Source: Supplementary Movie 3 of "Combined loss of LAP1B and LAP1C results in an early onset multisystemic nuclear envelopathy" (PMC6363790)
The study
The authors describe patients homozygous for a nonsense variant (c.961C>T, p.Arg321*) in TOR1AIP1, the gene for lamina-associated polypeptide 1 (LAP1), an inner nuclear membrane protein. They grow primary skin fibroblasts from two patients and from unrelated controls, and compare their nuclei and their behaviour in culture.

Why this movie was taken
It is one of three films of a scratch wound assay, one of control cells and one for each patient. This one shows fibroblasts from Patient 2 (IV-4; well #C8). Cells were grown overnight to a monolayer in a 96-well plate, scratched with a WoundMaker tool and imaged in an IncuCyte ZOOM. Single panel, phase contrast, no fluorescent marker. Images were taken every 2 h; the legend says 126 h, but the printed clock runs from day 0, 0:00 to day 5, 18:00 (138 h). Scale bar 300 µm; field 1.43 x 1.97 mm.

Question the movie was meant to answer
How do these patient-derived fibroblasts behave around a scratch wound over several days, and how does the cell-free area change with time?

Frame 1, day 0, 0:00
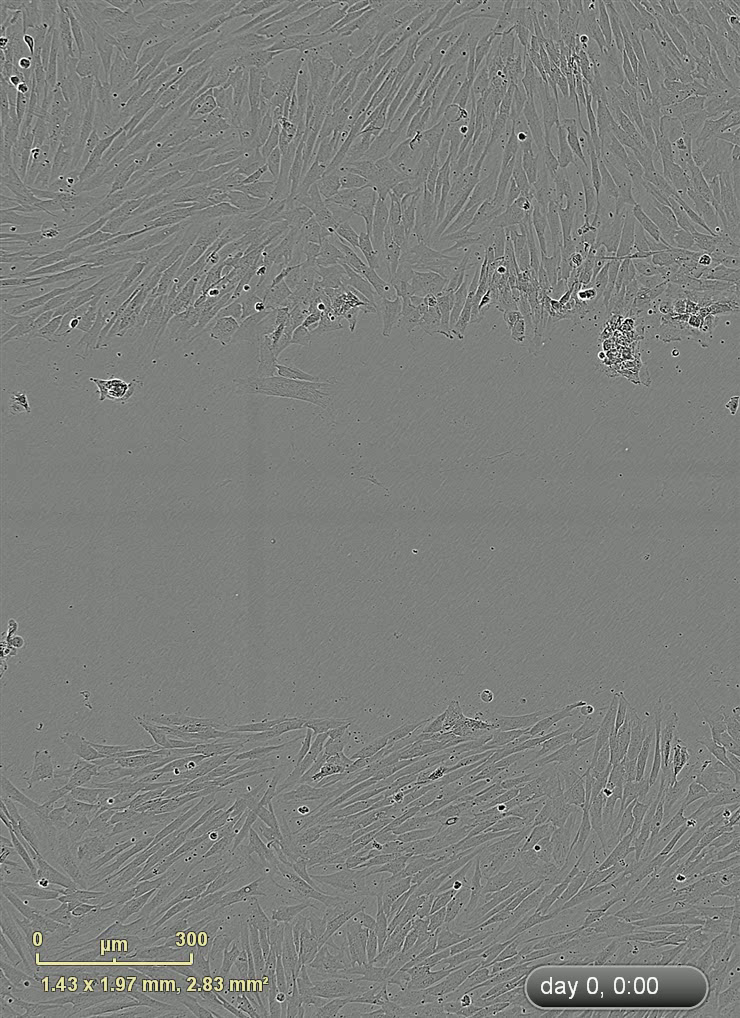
These are skin fibroblasts from a patient whose nonsense TOR1AIP1 variant deprives the inner nuclear membrane of both LAP1 isoforms (PMC10138496). In other work, LAP1 binds lamins and activates the ATPase torsinA in the perinuclear space, and fibroblasts need both proteins to move actin cables over the nucleus and draw it rearward before migrating (PMC10138496).

A scratch frees one side of each border cell from its neighbours. Fibroblasts normally respond by extending actin-driven lamellipodia into the space, gripping the substrate through integrin adhesions and pulling the body and nucleus forward, largely as individuals rather than as a sealed sheet. Division can add cells too, so closure tests migration, proliferation and survival together.

At the start, the spindle-shaped cells are near confluent and aligned in sweeping streams, the usual order of crowded fibroblasts, so this culture could still build a monolayer. The wound is about 0.7 mm wide and almost empty. Along one border the streams already slant or point into the gap; along much of the other, cells lie nearly parallel to the edge. Refractile clumps along the first border, and a smaller one at the end of the second, are probably cells torn or rolled up by the tool. A few attached cells lie just beyond the edge, either left behind or already spreading. Phase contrast shows cell outlines but cannot report LAP1 or nuclear envelope defects.

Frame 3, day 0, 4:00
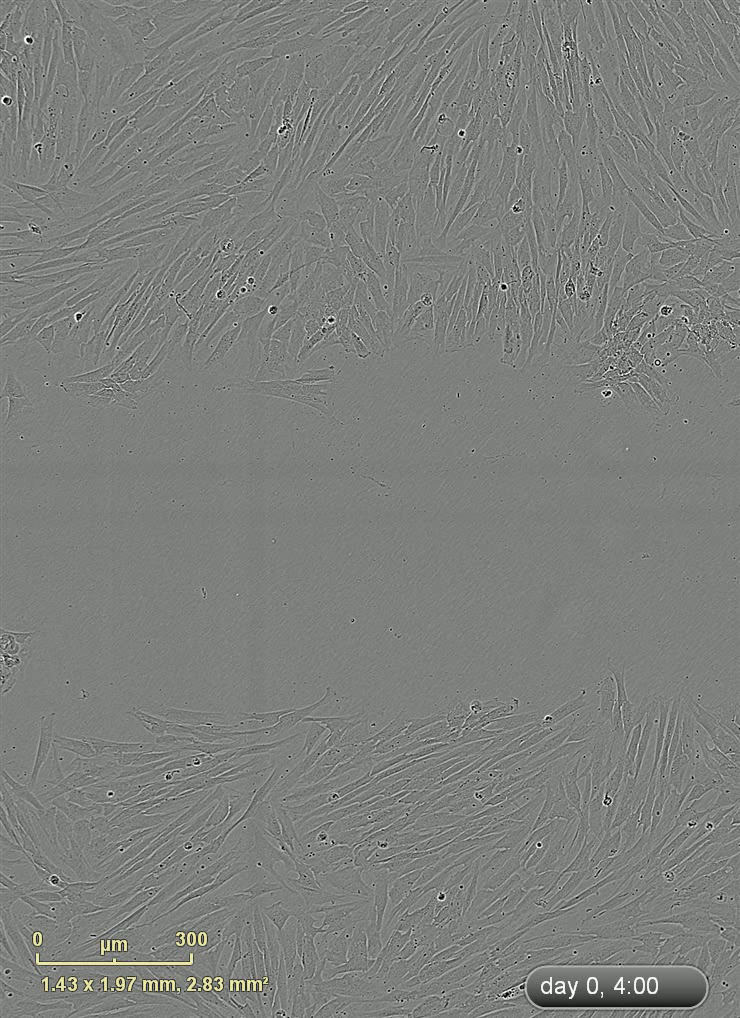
The patient's fibroblasts are recovering from the scratch and starting to enter the wound. Most of the rolled-up clumps held living cells. Within the first 2 h the refractile masses on one border flatten and fan out, and by 4 h they are groups of thin, spread cells joined to or close against the monolayer. This fits integrins re-gripping the plastic while actin polymerisation pushes out lamellipodia, so adhesion and spreading still work in these cells. The small clump at the end of the opposite border recovers less: it stays refractile and sends out only a thin cell or two, so some of its cells may be dead or slow to attach.

Border cells have advanced unevenly, by roughly 20–60 µm where the change is clear, and the cell-free area falls by about a tenth. Part of this early gain is probably re-spreading rather than migration of whole cells. Cells already pointing into the gap extend more readily, whereas many on the opposite border still lie along the edge and have hardly turned. The streams behind the edge keep their order, and the wound centre remains empty. Nuclear positioning, where LAP1 loss might matter, cannot be judged at this scale.

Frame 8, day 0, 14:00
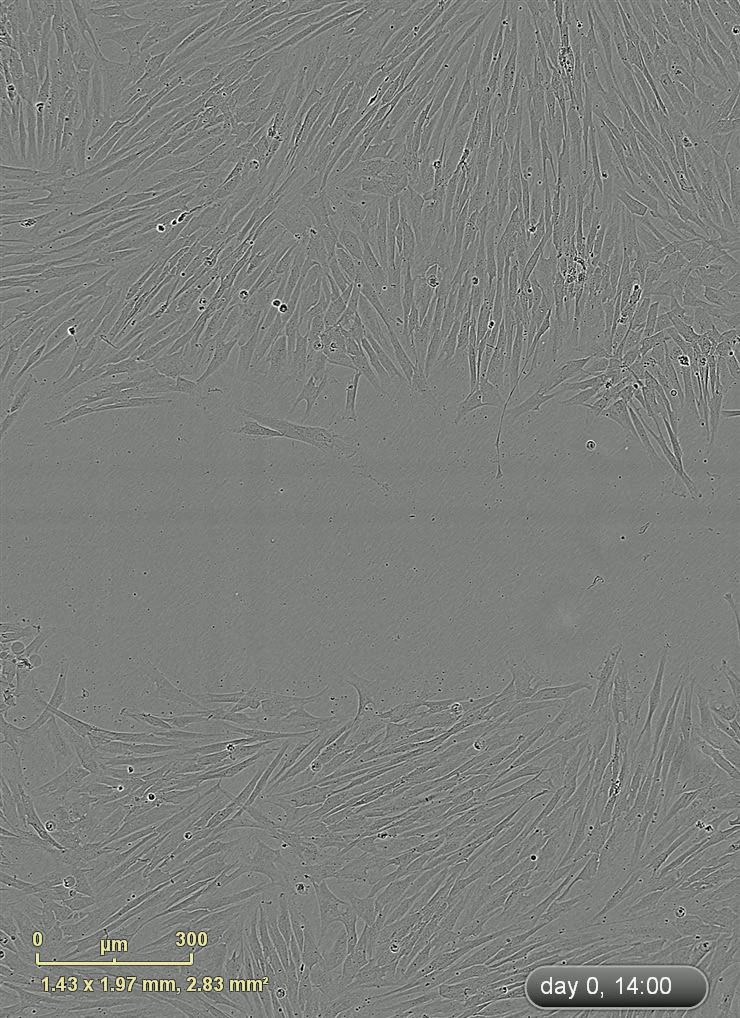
The patient's fibroblasts have moved from re-spreading to true migration. Whole cell bodies now advance, and the gap narrows clearly: about 30% of the starting cell-free area is now covered, and the gap averages about 0.5 mm across. Along the border whose streams already point into the wound, cells lengthen and pull forward by about 60–70 µm. Cells from the former clump lead, fanning out with tips about 160–180 µm further on, roughly 16–18 µm/h. Each probably extends a protrusion, grips the plastic and uses actomyosin contraction to bring up its body.

One very thin cell emerges ahead of its neighbours. A small cell island shifts its leading edge about 50 µm into the gap while a rear cell catches up beside it, so these fibroblasts can move with little neighbour contact. The opposite border gains far less: its middle stays aligned along the edge, while cells facing the gap extend locally. Starting orientation therefore probably shapes this asymmetry. The control film's well has lost a similar share of its gap by this time, so no slowing from LAP1 loss shows yet. Any contribution from division is unclear, as the few rounded cells are not clearly mitotic.

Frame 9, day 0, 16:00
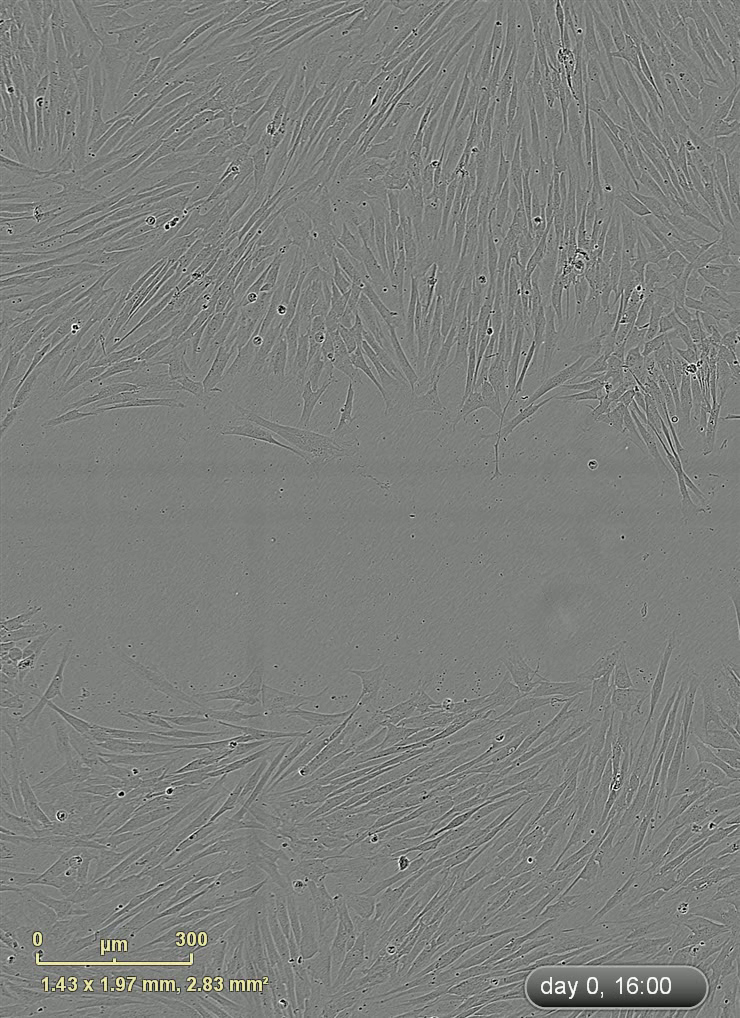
The lagging border is now beginning to respond: fibroblasts that lay along it are turning growth toward the open space. In its middle-left stretch, one edge-parallel cell spreads a broad, fan-like front about 35 µm into the wound, probably a lamellipodium built by actin polymerisation at a newly chosen leading edge. A neighbouring oblique cell lengthens, and a cell already pointing inward moves both its tip and its body by roughly 30–40 µm, so that one is migrating rather than only stretching. This supports the idea that initial orientation delayed this border, not a lack of motility.

On the opposite border, the cells from the former clump advance about 25–30 µm, near their earlier pace. The thin pioneer cell's tip has stalled, while a neighbour stretches toward it. Such stop-and-go behaviour fits individual cells cycling between protrusion, adhesion and contraction. The wound centre is still empty and overall width barely changes in these 2 h; no division can be confirmed.

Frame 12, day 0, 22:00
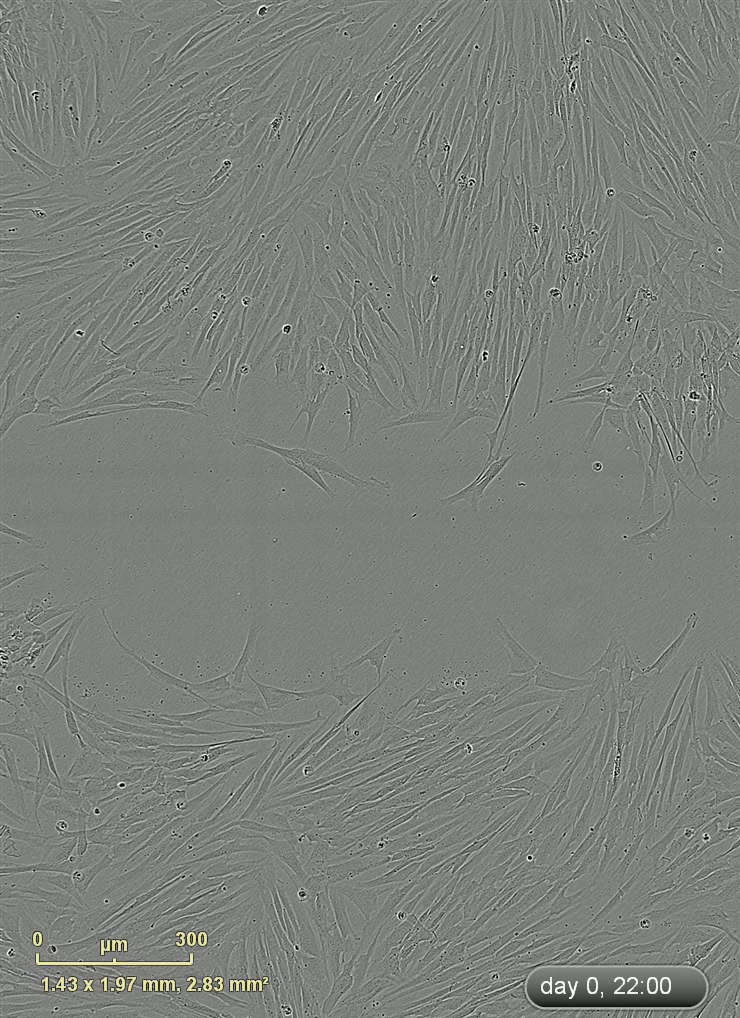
Both borders are now sending cells into the wound, and individual leaders are outrunning the monolayer. The formerly lagging border has caught up in kind: its edge-parallel cells are pulling out into long, inward-pointing processes. The cell that spread a fan now reaches roughly 90 µm farther, a neighbour arcs about 65 µm ahead, and others move their bodies outward. This strengthens the idea that these cells first had to repolarise, then could migrate.

On the opposite border, the thin pioneer's tip retracts by 18:00. A neighbour, probably the cell that stretched toward it, then shifts its body into the gap with a broad front, suggesting that its rear adhesions released as actomyosin contracted. The small island moves as much along the wound as across it, and the former clump's leader turns sideways, so locomotion here is only loosely directed. Beside the surviving clump on the other border, spindles now enter the field already lying along the wound.

Leaders approach within about 200–270 µm in places and the cell-free area is down to nearly 60% of its start, yet stretches that no leader has entered are still near 0.5 mm wide. Division remains unconfirmed.

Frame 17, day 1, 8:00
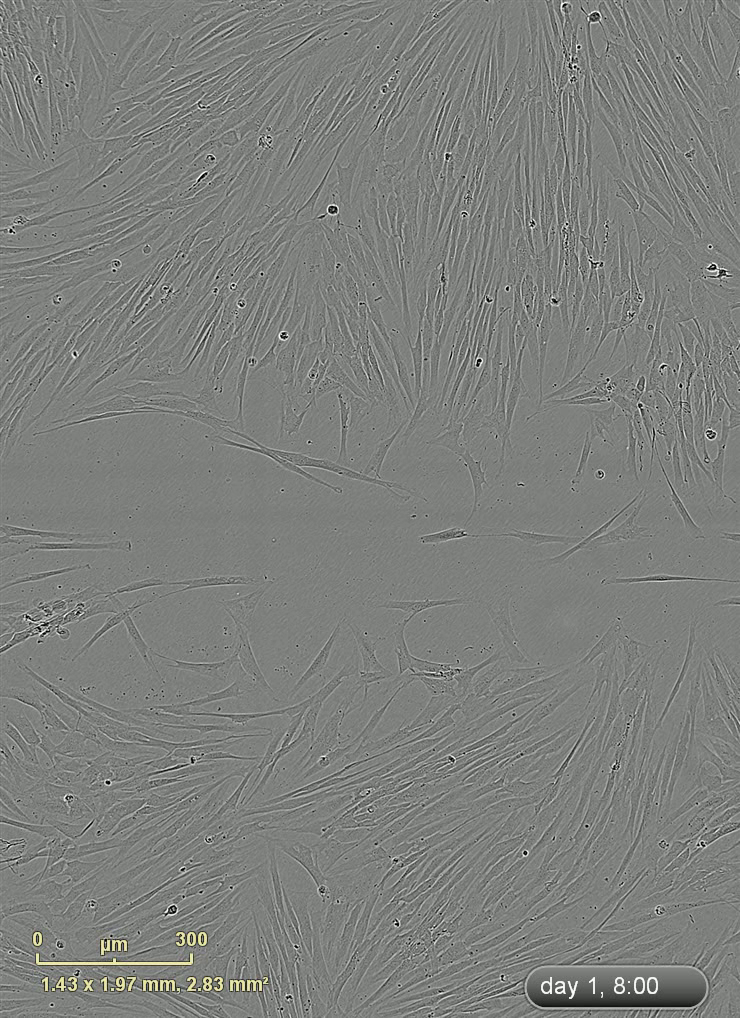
The patient's fibroblasts now break up the wound's empty centre, but as dispersed individuals rather than an advancing front. Two leaders cross near 02:00, then separate by about 06:00–08:00 and occupy the middle of the gap. Contact-triggered repolarisation could explain their parting, though phase contrast cannot show the signal. On the opposite border, cells strung in concave arcs move outward and leave a gap behind them, consistent with actomyosin tension between end adhesions followed by rear release.

Many leaders lie along the wound, including spindles arriving from beyond the field, so much of their movement fills space without bringing the borders together. Probably they lack neighbours to steer them; tracks or matrix left by the tool might also guide them. Leaders come within roughly 75–130 µm of each other, yet the denser fronts remain about 0.4–0.5 mm apart over much of the wound.

Behind the formerly lagging border, one spindle cell seems to round at 04:00, with short spread cells there at 06:00. This is a possible mitosis, but 2 h sampling cannot confirm it.

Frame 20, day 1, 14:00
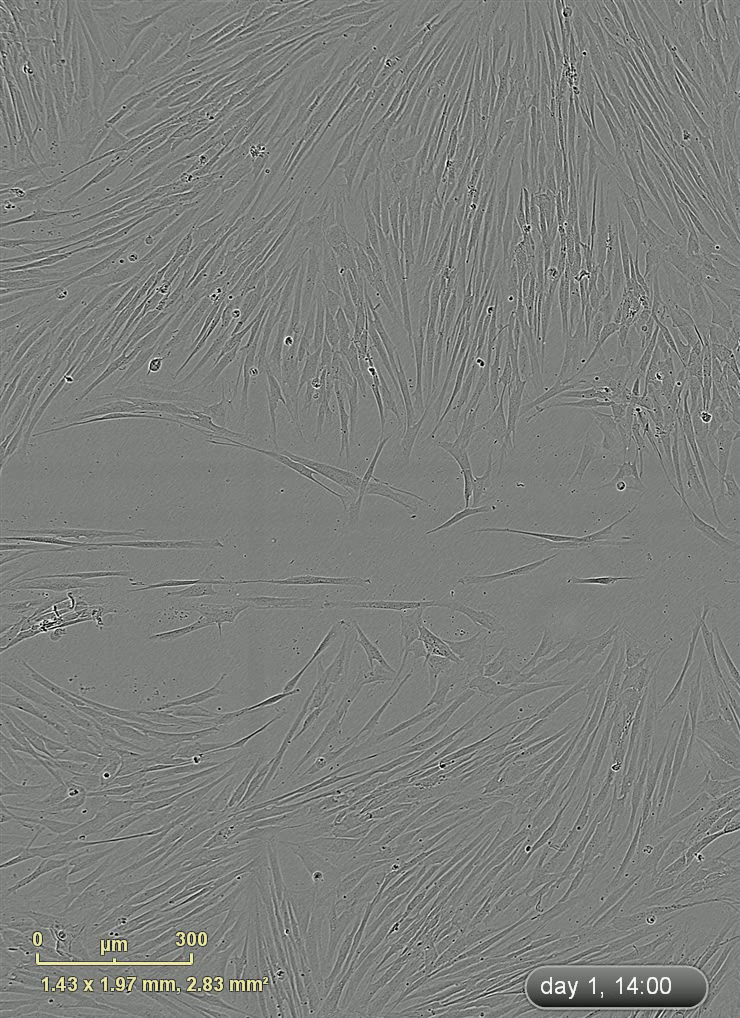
The patient's fibroblasts are now filling the wound lengthwise, forming end-to-end files along its axis while the dense fronts stay roughly 0.4 mm apart. Leading tips of two files near the surviving clump advance about 180 and 200 µm in 6 h (roughly 30–33 µm/h), whereas a spindle on the far side moves the opposite way as its long processes shorten. Travel in both directions argues against one shared attractant. It fits contact guidance, perhaps by tool tracks, matrix or the cells themselves, although this remains a guess.

Several cells that bridged the pocket behind the clump leave it, one briefly contracting, and rejoin others nearer the file. The pocket therefore opens further: local coverage is lost as cells move on. Motility is clearly intact, but it is poorly converted into closure.

Two cells on the clump-side border look mitotic. One is a refractile ball on short tapered ends at 10:00, gone by 12:00. The other, beyond the pocket, rounds by 12:00 on a thin tail, and two slender cells lie there by 14:00, though one may be a neighbour. In mid-gap, a leader shortens into dense bodies against a border cell at 10:00 and is stretched out again by 12:00; contraction or division could explain this.

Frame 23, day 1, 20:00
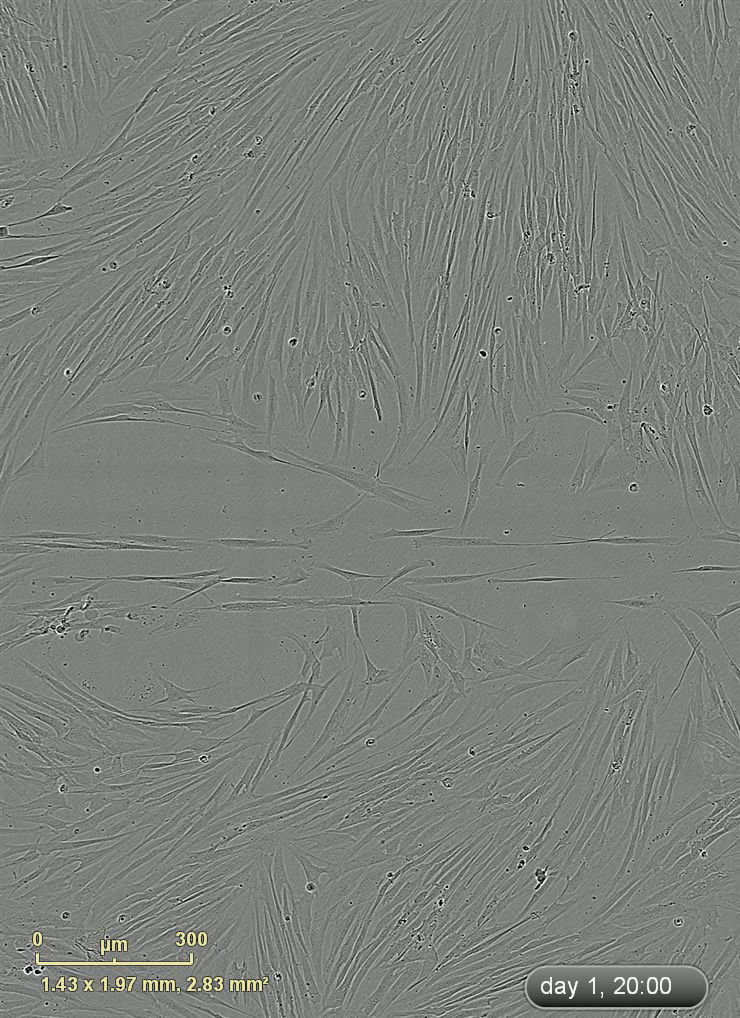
The fibroblasts are now populating the wound from within: division probably adds cells to the axial files while migration lengthens them. Beside the surviving clump, two refractile bodies sit paired at 16:00, and slender spindles replace them by 18:00. Farther along that file, a spindle gives way to a second pair at 18:00, followed by separate elongated cells at 20:00. Rounding, pairing and re-spreading strongly suggest two mitoses, though 2 h sampling misses the cleavage itself. If so, these patient cells can still divide and re-adhere in open space.

The tip of the neighbouring file advances about 170 µm at a fairly steady 28 µm/h. A cell straddling the opposite border's arc slips free and spreads about 100 µm deeper into the gap, and short oblique cells begin linking the files to each other and to the nearer border. The arc itself hardly shifts, probably because its end adhesions hold against actomyosin tension. Wide pockets on both sides of the files therefore persist, and the dense fronts barely approach.

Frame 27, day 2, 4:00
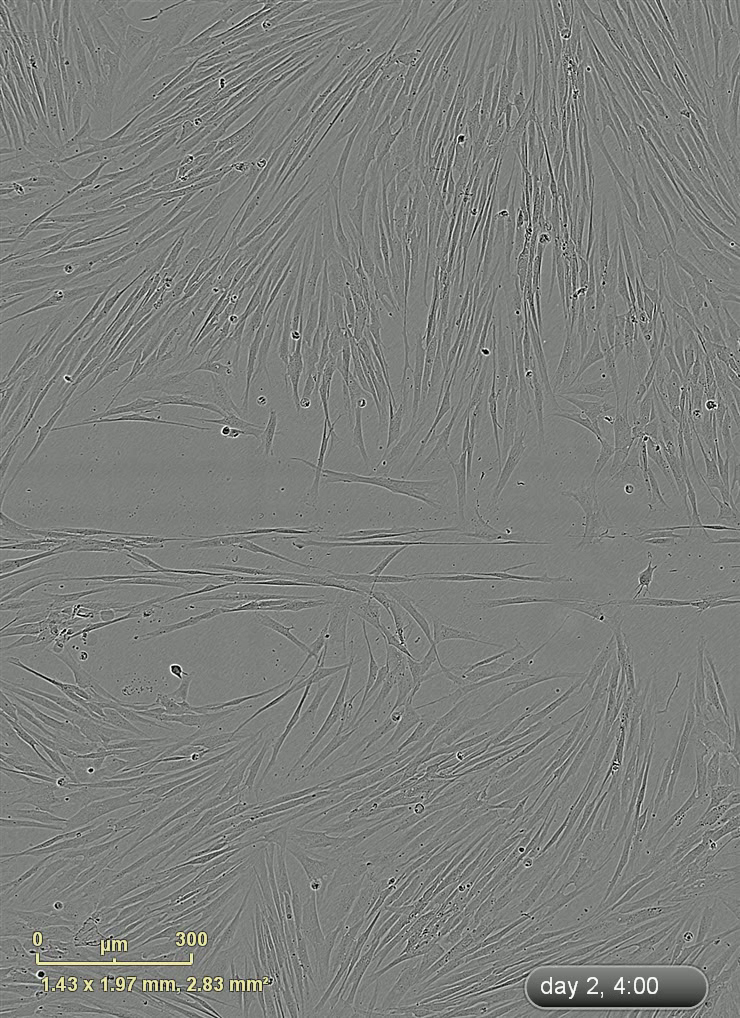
The fibroblasts are starting to link the axial files to both borders, so coverage gains in patches. Beside the surviving clump, file cells overlap into a more continuous strand, which now curves into the nearby border, and farther along that border's peak reaches the end of a file. From the opposite border, one spindle extends about 80 µm inward and another cell broadens close to the files, consistent with continued protrusion and adhesion.

Other cells give ground. A cell linked end-to-end with the long leader draws back, shortens by 02:00 and is replaced by a refractile pair at 04:00, probably a division that temporarily withdraws it from spreading. Another division is likely at the far end of the files, where a tight refractile pair at 00:00 gives way to flat, many-pointed spread cells by 02:00. Rounded bodies appear successively along one file from 22:00 to 02:00; these could be separate mitoses or one loosely attached or dying cell being displaced. The arc remains anchored, leaving a pocket about 0.2 mm wide. Motility therefore persists while closure stays uneven.

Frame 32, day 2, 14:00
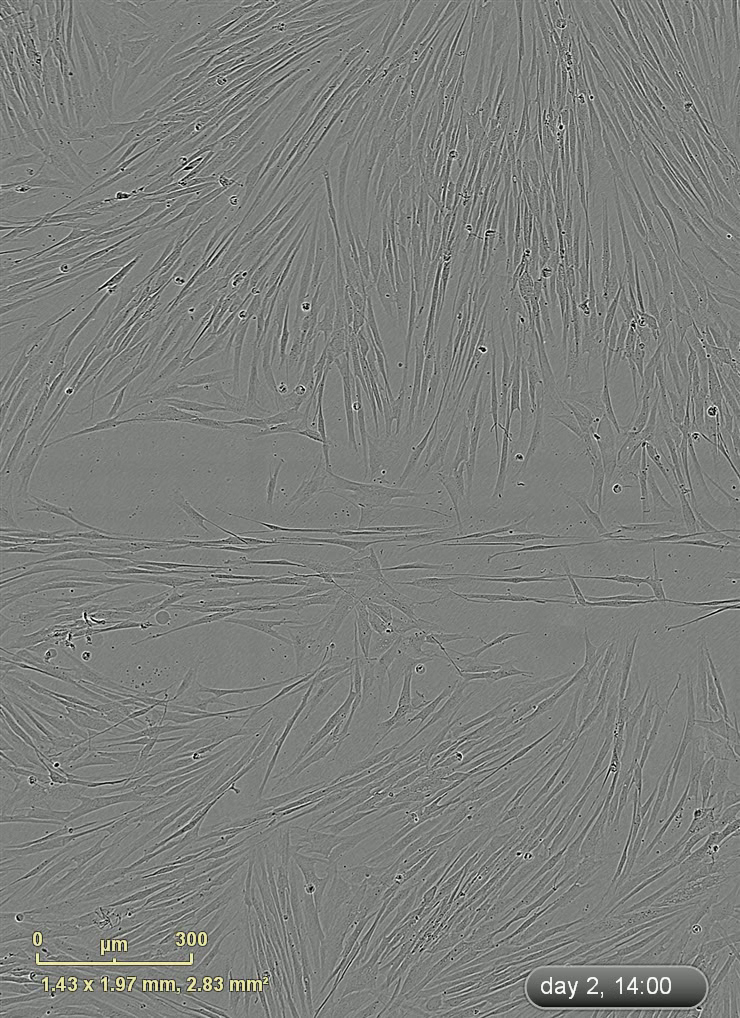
Cell division appears to be supplying much of the new coverage. Several fibroblasts round up in the files, behind the arc and in the pocket beside the clump. Just behind the arc, one cell shrinks onto a thin tail at 08:00, becomes refractile paired bodies at 10:00 and is gone by 12:00, probably a mitosis whose daughters re-spread. The pair at the arc's end flattens by 06:00, supporting the earlier reading of division over death. Slender cells also appear across the clump-side pocket's border after a rounded cell there disappears.

Migration then redistributes cells. A short fibroblast at the arc's end narrows, fans out, detaches and stands alone about 90 µm deeper by 14:00. The arc does not follow: its end joins a border spindle, probably renewing the anchorage that holds it under actomyosin tension. Short cells now span neighbouring files, and oblique cells from a file reach toward the arc. That pocket is still about 0.2 mm wide, so new cells mainly reinforce the existing network rather than close it.

